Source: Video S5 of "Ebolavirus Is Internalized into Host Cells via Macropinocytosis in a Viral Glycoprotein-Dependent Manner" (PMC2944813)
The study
The authors follow fluorescently labelled Ebola particles in live cultured cells and test which uptake route they use. EbolaΔVP30 is a biologically contained Ebolavirus that lacks the VP30 gene, so it multiplies only in cells supplying VP30; its particles resemble authentic virus in shape.

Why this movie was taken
To compare the positions of virus particles and one endosome marker over time. Vero cells (African green monkey kidney epithelium) express eGFP-SNX5 (green); SNX5 is a sorting nexin that associates with newly formed macropinosomes. Virions are labelled with DiI (red), a lipophilic dye in the viral envelope; overlap of the two colours appears orange to yellow. Virions were adsorbed for 30 min on ice, then the cells were moved to 37°C and imaged live by confocal microscopy. Single panel, no drug treatment. The caption gives one image every 20 s and a 15 min incubation; the file has 40 frames. No clock or scale bar is visible in the frames supplied, and the exact time of the first frame after warming is not stated.

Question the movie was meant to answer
Where are the red particles relative to the green vesicles, and does this change over time?

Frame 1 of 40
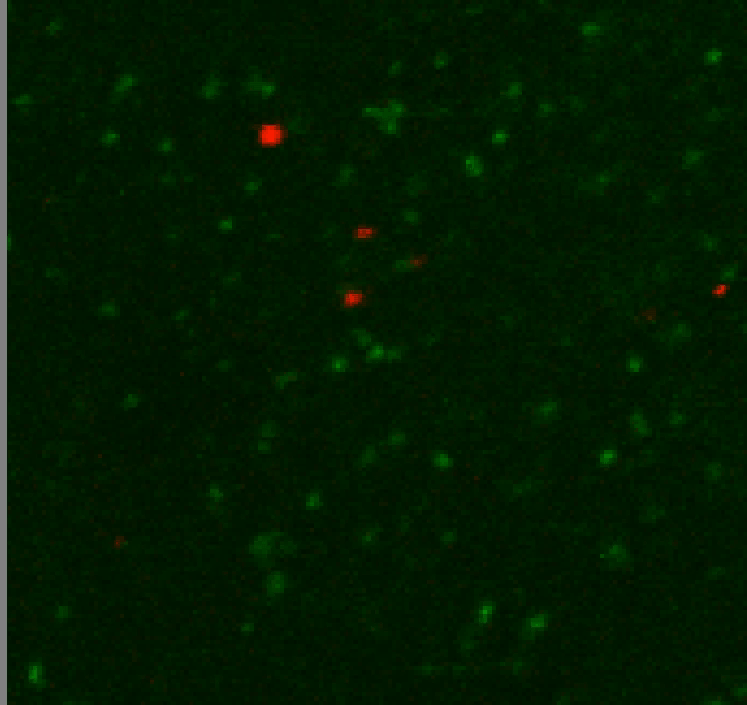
The field probably lies within one Vero cell, whose cytoplasm holds dozens of scattered eGFP-SNX5 structures, mostly small puncta with a few larger or clustered patches. SNX5 is a cytosolic protein with a PX domain and a BAR domain that favours curved membrane, so puncta mark membranes that have recruited it. Whether its PX domain binds phosphoinositides itself [PMC2576169] or it arrives mainly through its partners SNX1 and SNX2 [PMC5348129] is disputed. In other work these membranes include ruffling plasma membrane and the new macropinosomes formed when actin-driven ruffles fold over and seal in fluid [PMC2576169], and also early endosomes, where SNX5 helps sort cargo into tubules. The many puncta here therefore need not have anything to do with virus.

Ebola particles must reach an endosome before their glycoprotein can fuse viral and cell membranes. Binding on ice lets virions attach while blocking uptake; warming releases them roughly together. The movie asks whether they then enter SNX5-positive compartments.

At this point the virions are largely separate from SNX5. The brightest DiI particle, possibly an aggregate or several virions, has no distinct SNX5 vesicle on it, and two more near the centre also lack clear overlap. A dimmer particle beside them and one at the far edge each lie next to an SNX5 vesicle, but adjacency is not enclosure. Most virions are probably still at the surface or in SNX5-negative carriers; one optical plane cannot distinguish these.

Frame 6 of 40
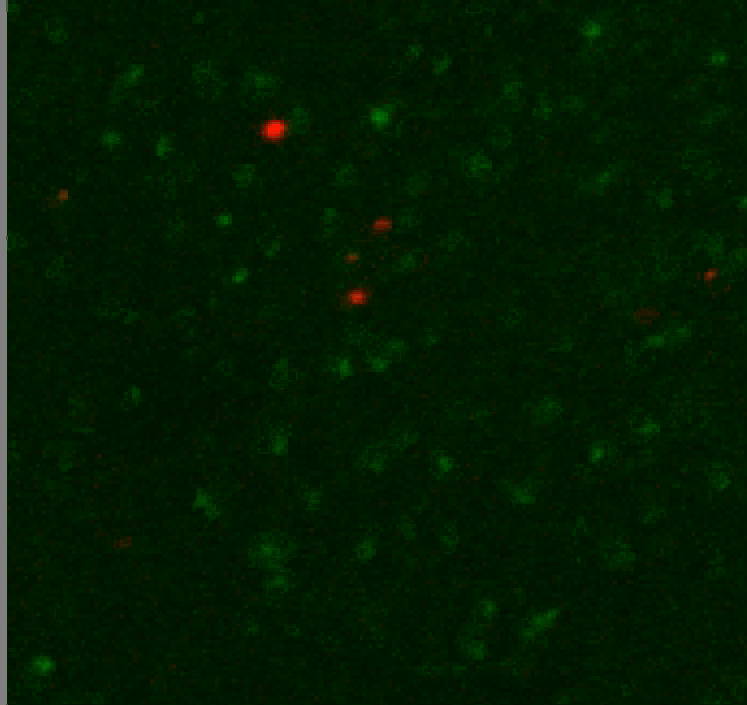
The virions are moving independently of one another but have not settled into SNX5 compartments. Over about 100 s, a small particle near the centre first crosses to the other side of the SNX5 vesicle it had been close to, then travels steadily away from it, passing between two brighter virions, while the vesicle stays behind. It carries weak SNX5 signal in only an image or two, so the early proximity was not lasting capture. Its progress against slower neighbours argues against whole-cell drift; it could be carried in an SNX5-negative vesicle or moving along the surface on a receptor coupled to actin.

The brightest particle barely moves and has only a weak SNX5 patch beside it. The lower central virion has a faint SNX5 rim on one side for several images and then loses it. A particle at the opposite edge from the earlier far-edge virion now shows mixed DiI and SNX5 signal, a possible first overlap that needs to persist.

SNX5 membranes are also remodelling: an irregular cluster rounds into one compact spot, perhaps through fusion or tubule retraction. Many other puncta look dimmer and more diffuse, which focus change or bleaching could explain without SNX5 release.

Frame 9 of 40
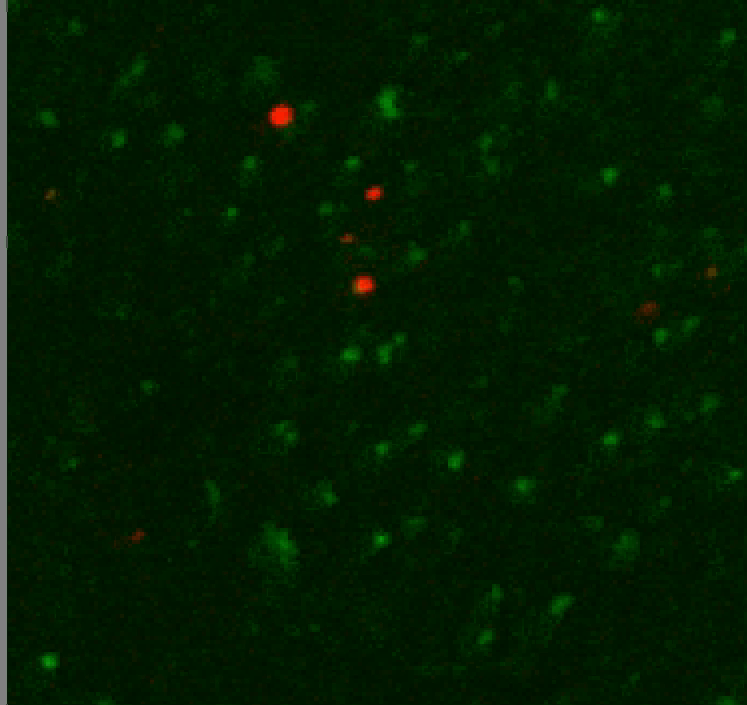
A minority of virions now appear to be acquiring SNX5 membrane, while the rest stay outside it. The edge particle that first showed mixed signal still carries SNX5 about 60 s later, despite fading briefly as the whole field dimmed, so a real association is more likely. The virion at the opposite edge, DiI-only at first, now also shows mixed signal in this latest image alone, and the lower central virion, which lost its earlier faint rim, again has a thin SNX5 rim on one side. These could be delivery into a vesicle, SNX5 recruitment to a virus-containing one, or simple overlap in projection.

The brightest particle still only abuts a weak SNX5 patch. The upper central virion advances beyond the modest shift shared by most structures, without visible SNX5, so its motility does not require a detectable SNX5 coat.

SNX5 puncta have sharpened again together with the DiI signal, which supports focus change rather than SNX5 release or bleaching as the cause of the earlier dimming.

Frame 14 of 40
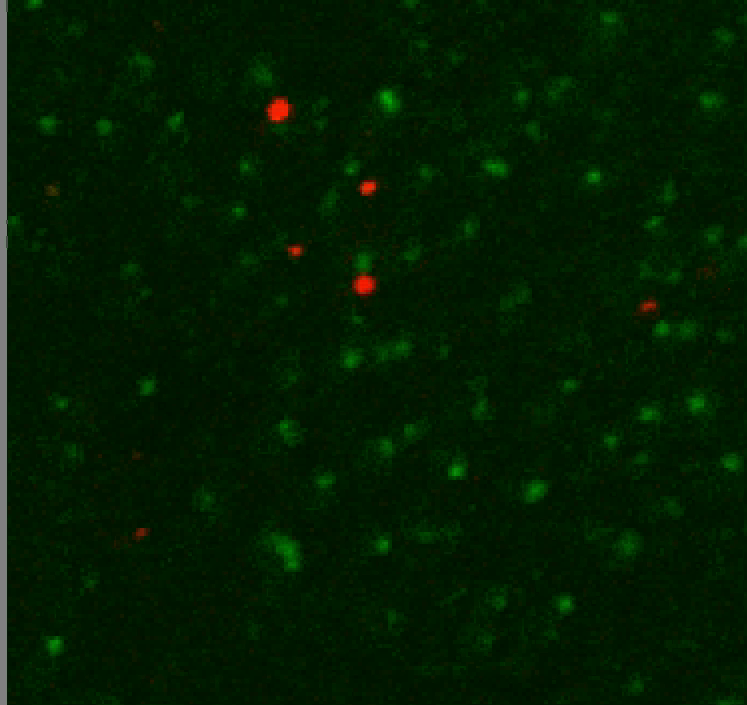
The virions still pass in and out of SNX5's neighbourhood without being stably enclosed. The SNX5 rim on the lower central virion shifts to one side, and by the end of these 100 s a distinct SNX5 vesicle sits against the particle while its DiI core stays clear. This is a contact lasting several images, perhaps a vesicle docking or a nearby carrier held in place, but not yet delivery into it.

The two edge virions diverge. One again shows mixed signal after fading with focus, whereas the other quickly becomes faint and DiI-only, so my reading that a minority were acquiring SNX5 was too strong.

The small central mover lingers, then moves off in a burst and turns, with no visible SNX5 coat. Such stop-and-go motion fits intermittent transport in an SNX5-negative carrier or at the surface. The upper central virion drifts out and back, suggesting local confinement rather than the advance noted earlier. The brightest particle remains uncoated.

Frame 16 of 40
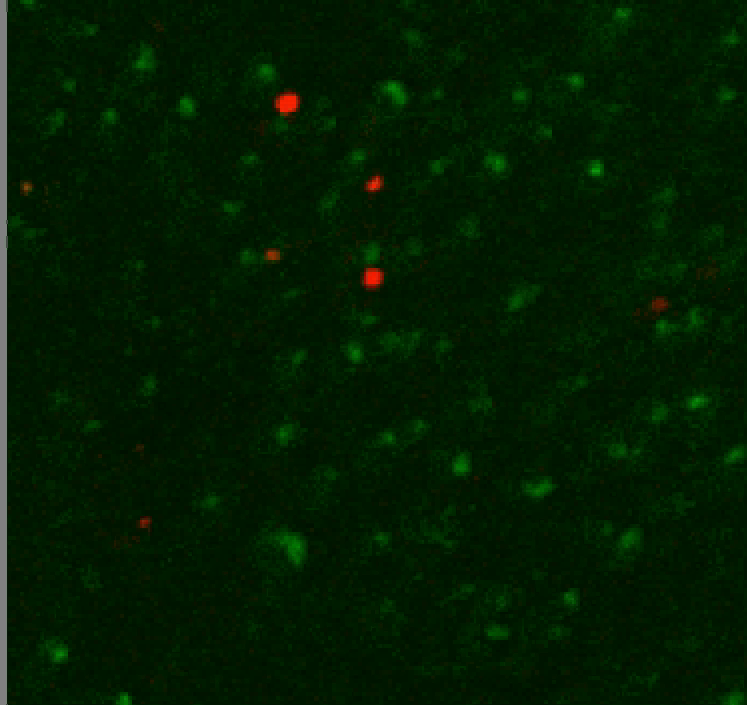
The clearest sign yet that a virion travels with SNX5 membrane comes from the edge particle that has carried mixed signal on and off. It jumps outward within one 20 s step, then nearly stops, and its DiI and SNX5 signals stay together throughout. Most neighbours drift slightly the other way, so this is not whole-cell movement, and chance overlap is less likely. The virion probably rides in, or is tightly attached to, an SNX5-positive carrier, perhaps moved by a microtubule motor, though the cytoskeleton is unlabelled.

The small central mover also travels against the shared drift, closing on a faint SNX5 vesicle. By the end it shows mixed signal itself while that vesicle remains separate beside it. This could be early SNX5 recruitment, but one image cannot establish it.

The lower central virion keeps its SNX5 neighbour, but both follow the shared drift, so their pairing remains contact rather than demonstrated enclosure. The brightest virion and the upper central one remain without a clear SNX5 coat.

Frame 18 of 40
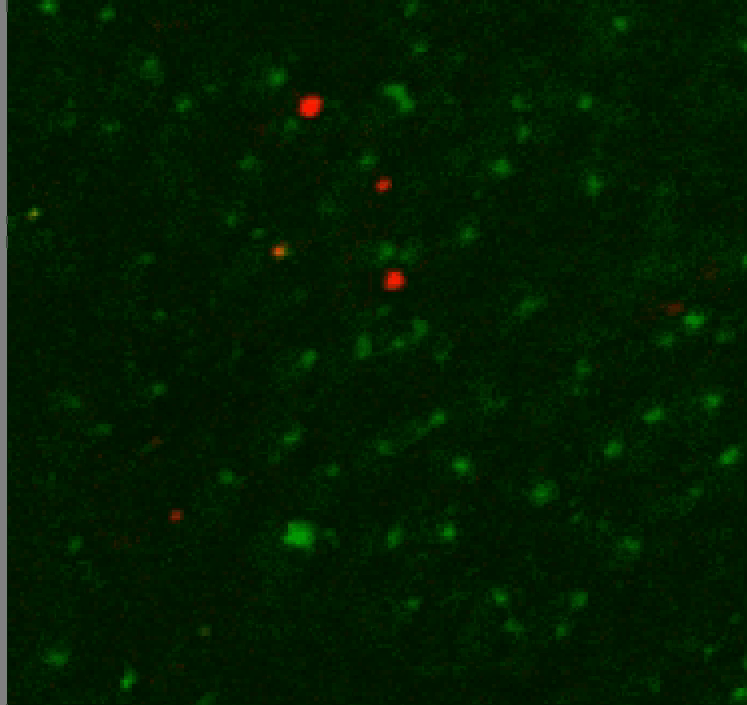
Two virions now look more firmly tied to SNX5 membrane. The small central mover keeps its mixed signal through this interval and its SNX5 component strengthens, while the vesicle beside it drops from view. That vesicle may have fused with the virion's carrier, though it could also have left focus. The edge virion jumps to where an SNX5 vesicle had just been and now carries proportionally more SNX5 than DiI, suggesting that it joined that vesicle; overlap in projection remains possible.

Entry is not synchronous. The brightest virion, the lower central one and a dim peripheral one all move farther than most nearby SNX5 vesicles, still without a coat. The lower central virion's contact with its neighbour loosens slightly, which weakens the docking idea.

The SNX5 endosomes keep remodelling: a large lobed structure becomes compact, and a thin strand links two puncta, possibly a sorting tubule.

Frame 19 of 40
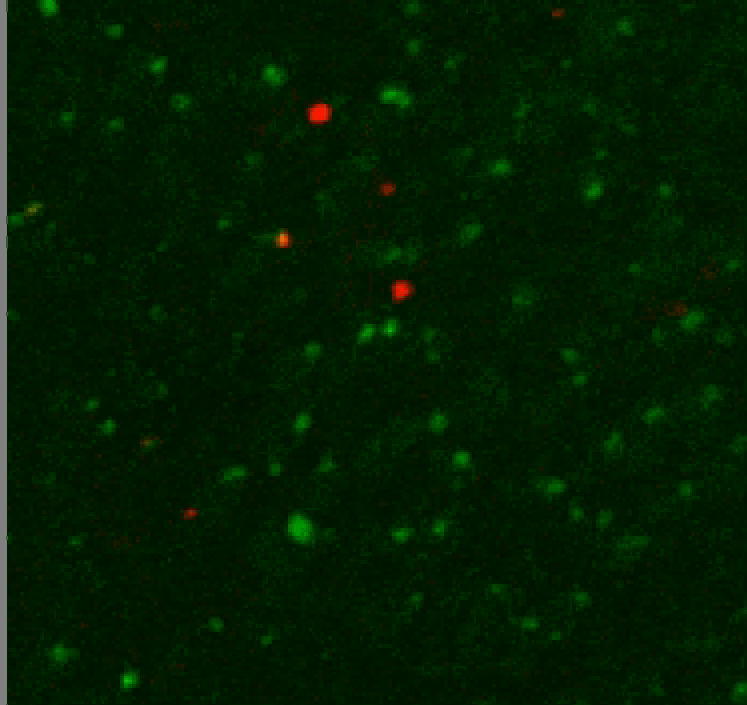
The small central virion stays with SNX5 membrane for another 20 s and moves differently from the uncoated particles. The brightest virion and its two central neighbours all shift the same way without a coat, whereas the mixed particle moves nearly across their path, with a faint SNX5 wisp trailing at its side. Nearby SNX5 vesicles do not follow the uncoated trio uniformly, so those virions may share a moving support, perhaps the cell surface or cortex, while the mixed one probably rides its own carrier. Their common step also makes independent motor transport less likely for the trio.

The lower central virion separates further from its SNX5 neighbour, so docking now looks doubtful. The edge virion keeps its mixed signal beside a newly visible SNX5 vesicle, and a dim peripheral virion shows a possible first overlap.

The strand between two SNX5 puncta is gone, leaving one rounder spot; it may have retracted, broken or left focus.

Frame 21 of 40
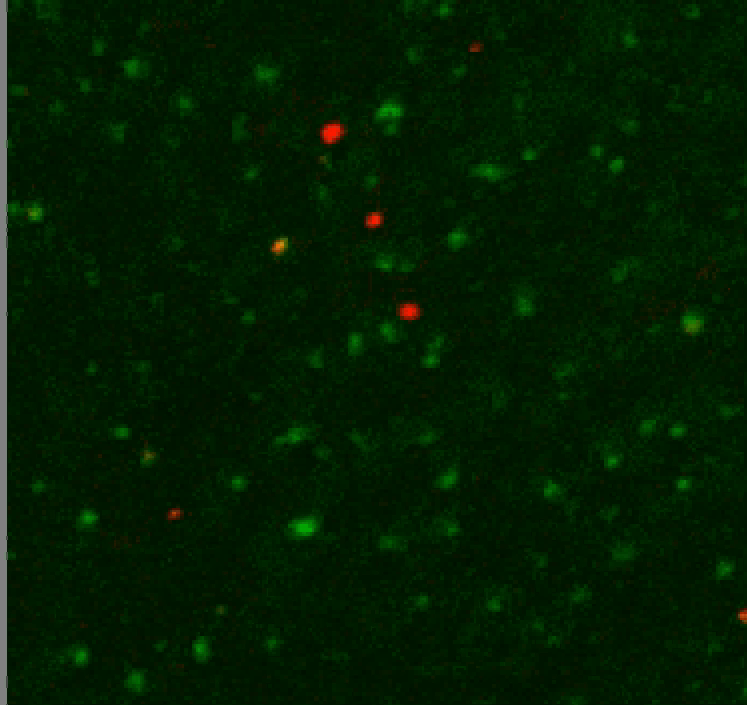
More virions now overlap SNX5 compartments, though not all of these contacts need be entry. A dim virion near the edge of the view starts beside an SNX5 vesicle, touches its edge 20 s later, and now lies within its outline as mixed signal, with no separate DiI spot left. Approach followed by merging could mean fusion of an SNX5-negative carrier with the vesicle. However, the virion's steps match in size and direction those of the brightest and lower central virions far away, while the SNX5 field moves much less, so shared motion may simply have carried it over or under the vesicle. A second dim peripheral virion keeps its first overlap and gains relatively more SNX5. The long-associated edge virion now sits within a rounder SNX5 spot, and the small central one gains further SNX5 relative to its DiI.

Other virions remain outside. A small one with little SNX5 makes a long run in two successive steps, probably on its own carrier or along the surface. The brightest and lower central virions continue in parallel, but the upper central one veers away, so my suggestion of a shared moving support now fits the dim virion better than it does the upper central one.

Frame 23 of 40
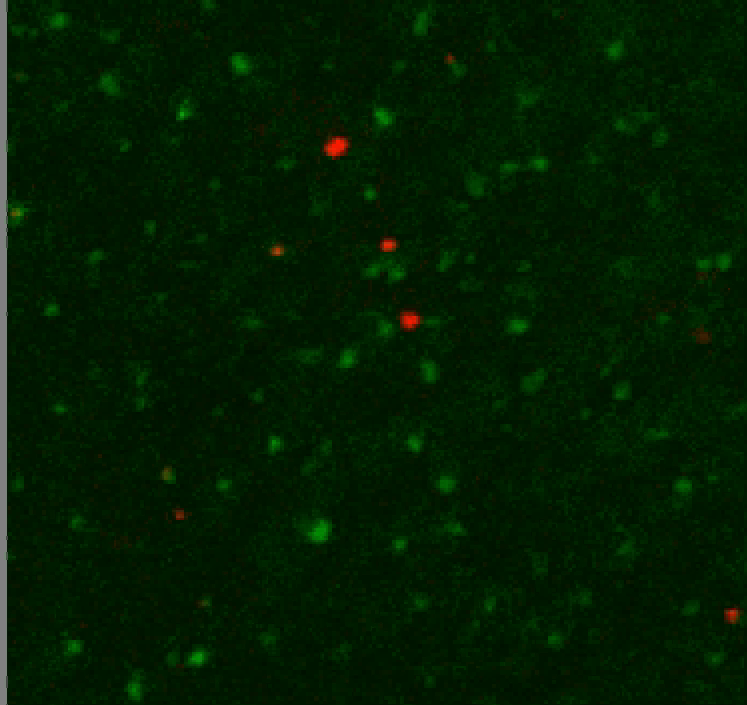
Association with SNX5 membrane is proving reversible for some virions. The dim one near the edge of the view separates from the SNX5 vesicle whose outline it had shared: within 20 s the SNX5 signal lies mostly to one side, and by the end the DiI spot is bare, with two small SNX5 puncta well away. A vesicle passing above or below would explain the brief merge, which weakens delivery by fusion, although SNX5 could also have left the virion's compartment.

The small central virion barely moves but progressively loses SNX5 relative to DiI. This could be coat release as its carrier matures, since in other work SNX5's association with macropinosomes is highly dynamic [PMC2576169], or loss of an overlapping vesicle.

Two other virions keep their SNX5 while moving: the long-associated edge virion travels outward, and a dim peripheral one steps one way and then farther back the other way, as if on a carrier that reverses. The upper central virion moves close to a pair of SNX5 vesicles but remains uncoated.

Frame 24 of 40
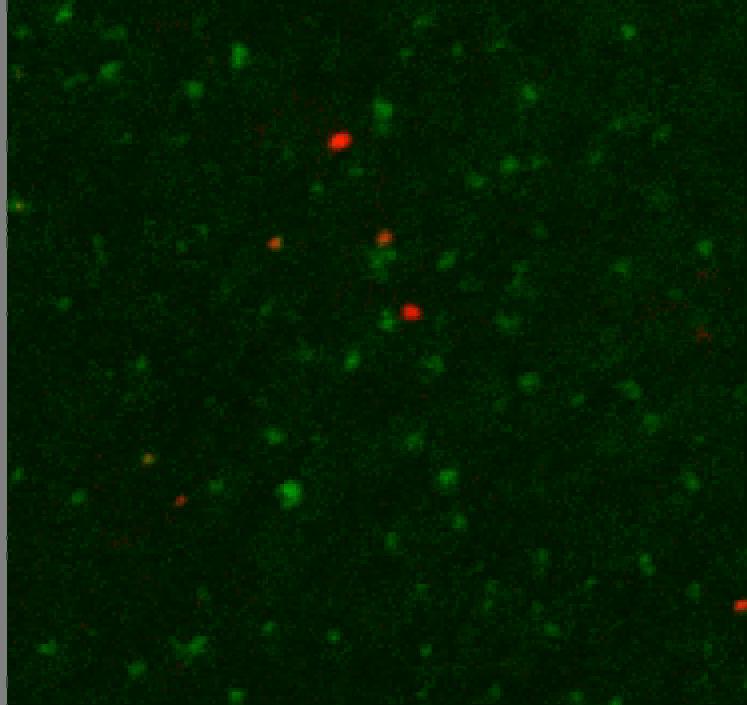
The upper central virion, bare until now, may be making its first contact with SNX5 membrane. Over 20 s, the SNX5 pair beneath it draws into one irregular cluster reaching its underside, and the particle's DiI signal becomes mixed with SNX5. The vesicles may be fusing with its carrier, or the carrier may be recruiting SNX5; overlap in depth could look the same in a single image.

One dim peripheral virion moves back along part of its last run, and its SNX5, previously offset to one side, now coincides with the DiI. Staying together through repeated reversals supports a shared carrier. The largest SNX5 endosome also appears to travel far, without visible virus, so these compartments move whether or not they carry virions.

The brightest and lower central virions remain uncoated, and their small step matches that of several SNX5 vesicles, suggesting shared cell or stage drift rather than transport. The small central virion again shows SNX5 along one side, weakening my suggestion of progressive coat release.

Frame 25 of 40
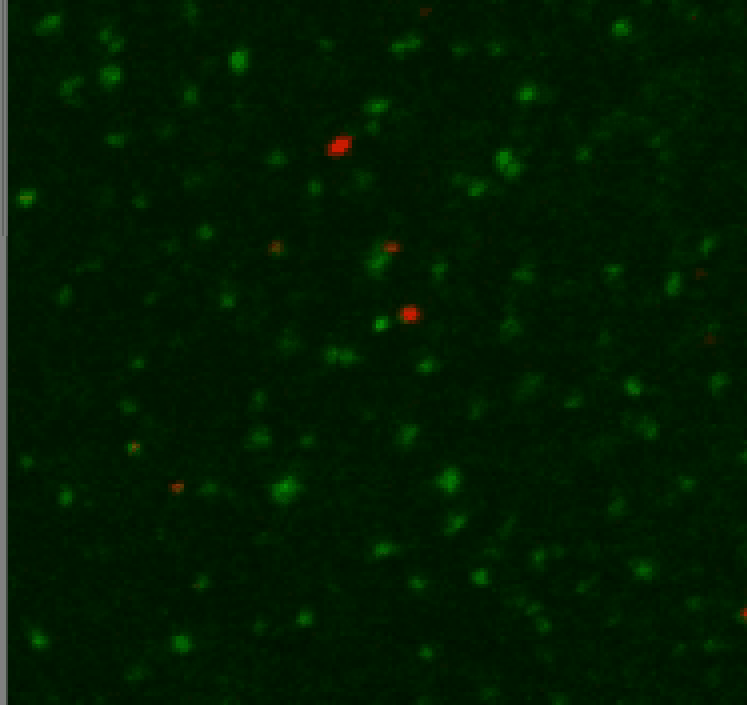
The upper central virion keeps its contact with SNX5 membrane for a second image, which makes chance overlap somewhat less likely, but it is not yet enclosed. The irregular SNX5 cluster beneath it draws into a more compact, elongated body that touches the virion's side, while the DiI signal remains a separate spot at the margin. This fits a vesicle docking with the virion's carrier, or simply two compartments held close together.

The best candidates for virions inside SNX5 compartments are still peripheral. The long-associated edge virion now has its DiI within a stronger SNX5 spot as it moves inward, and the dim peripheral virion retains SNX5 around its core through another step. SNX5 puncta sharpen across the field, so the brighter signal alone does not show recruitment.

The lower central virion's SNX5 neighbour becomes compact but stays separated by a narrow gap, and the brightest virion remains bare. Proximity is therefore still not reliably leading to uptake into SNX5 vesicles.

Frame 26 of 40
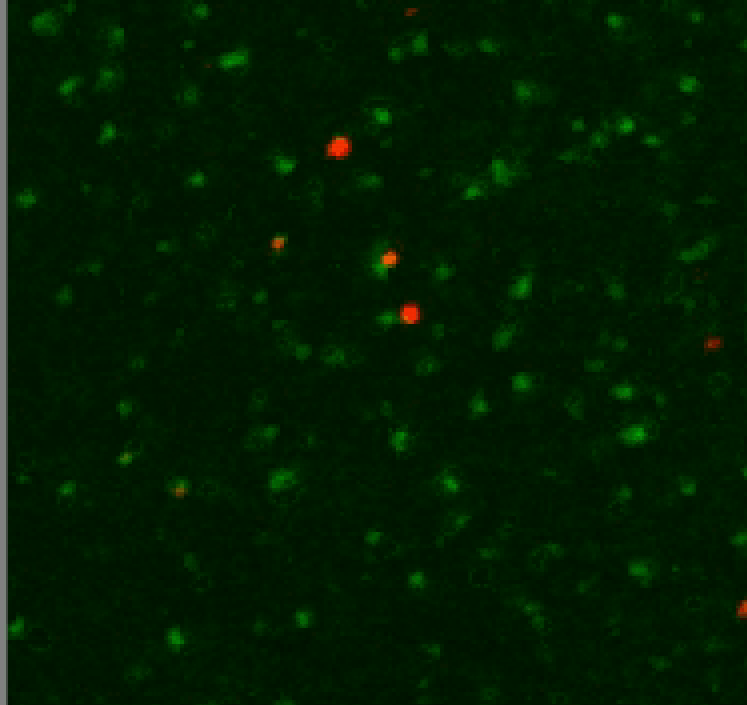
The upper central virion moves deeper into contact with SNX5 membrane, making it the best current candidate for entry into an SNX5 compartment. Over 20 s it shifts toward the vesicle at its side, and its DiI now coincides with strong SNX5 signal over the vesicle's margin. The brightest and lower central virions stay put, so drift does not explain this approach. Its carrier may be docking or beginning to fuse with the vesicle, but SNX5 still extends to one side, so enclosure is not shown.

The lower central virion's SNX5 neighbour closes the gap and touches it, reopening the docking idea I had called doubtful; here the vesicle comes to the virion. A dim peripheral virion also gains SNX5 as the vesicle beside it fades from view, possibly by joining it.

The long-associated edge spot now shows almost only SNX5. Its DiI may have left focus, so this is not evidence of viral fusion.

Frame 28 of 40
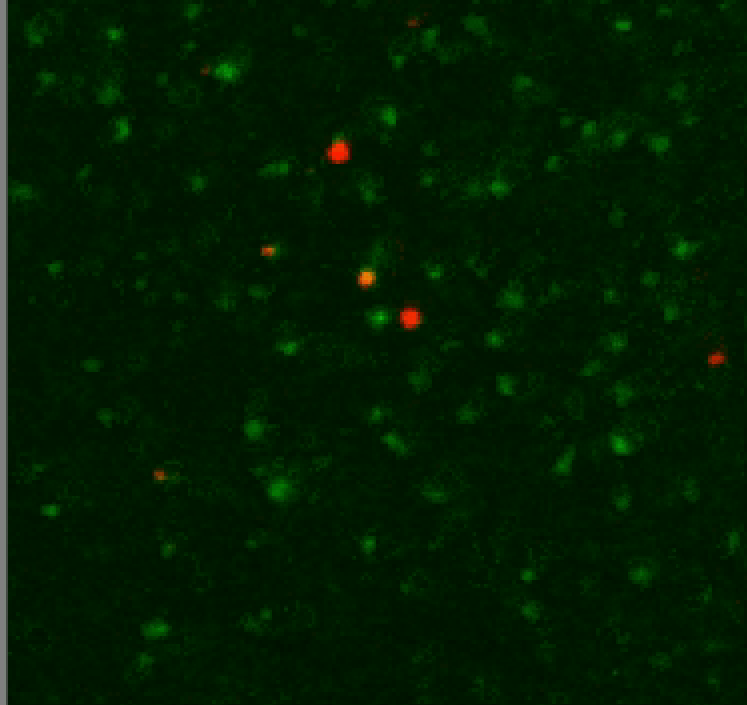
The upper central virion now appears to travel with SNX5 membrane, which strengthens the case for entry into an SNX5 compartment. Over 40 s it moves away from its earlier position in two steps. The SNX5 beside it first keeps pace, then coincides with the DiI in a compact mixed spot, leaving only a faint wisp behind. The brightest and lower central virions barely move, so drift does not explain this. Its carrier has probably merged with part of the SNX5 vesicle or recruited its coat, the wisp perhaps being a tubule left behind; enclosure remains unproven in one plane.

The lower central virion's neighbour first extends a thin SNX5 bridge toward it, then becomes compact across a clear gap, so that contact again ended without delivery.

Association loosens elsewhere: the small central virion and a dim peripheral one both move with SNX5 offset to one side of their DiI. At the long-associated edge spot, the SNX5 endosome persists close to its last site, broader and dimmer, but no DiI is detectable on it; the virion may have left it or lies out of focus, so its fate is unknown.

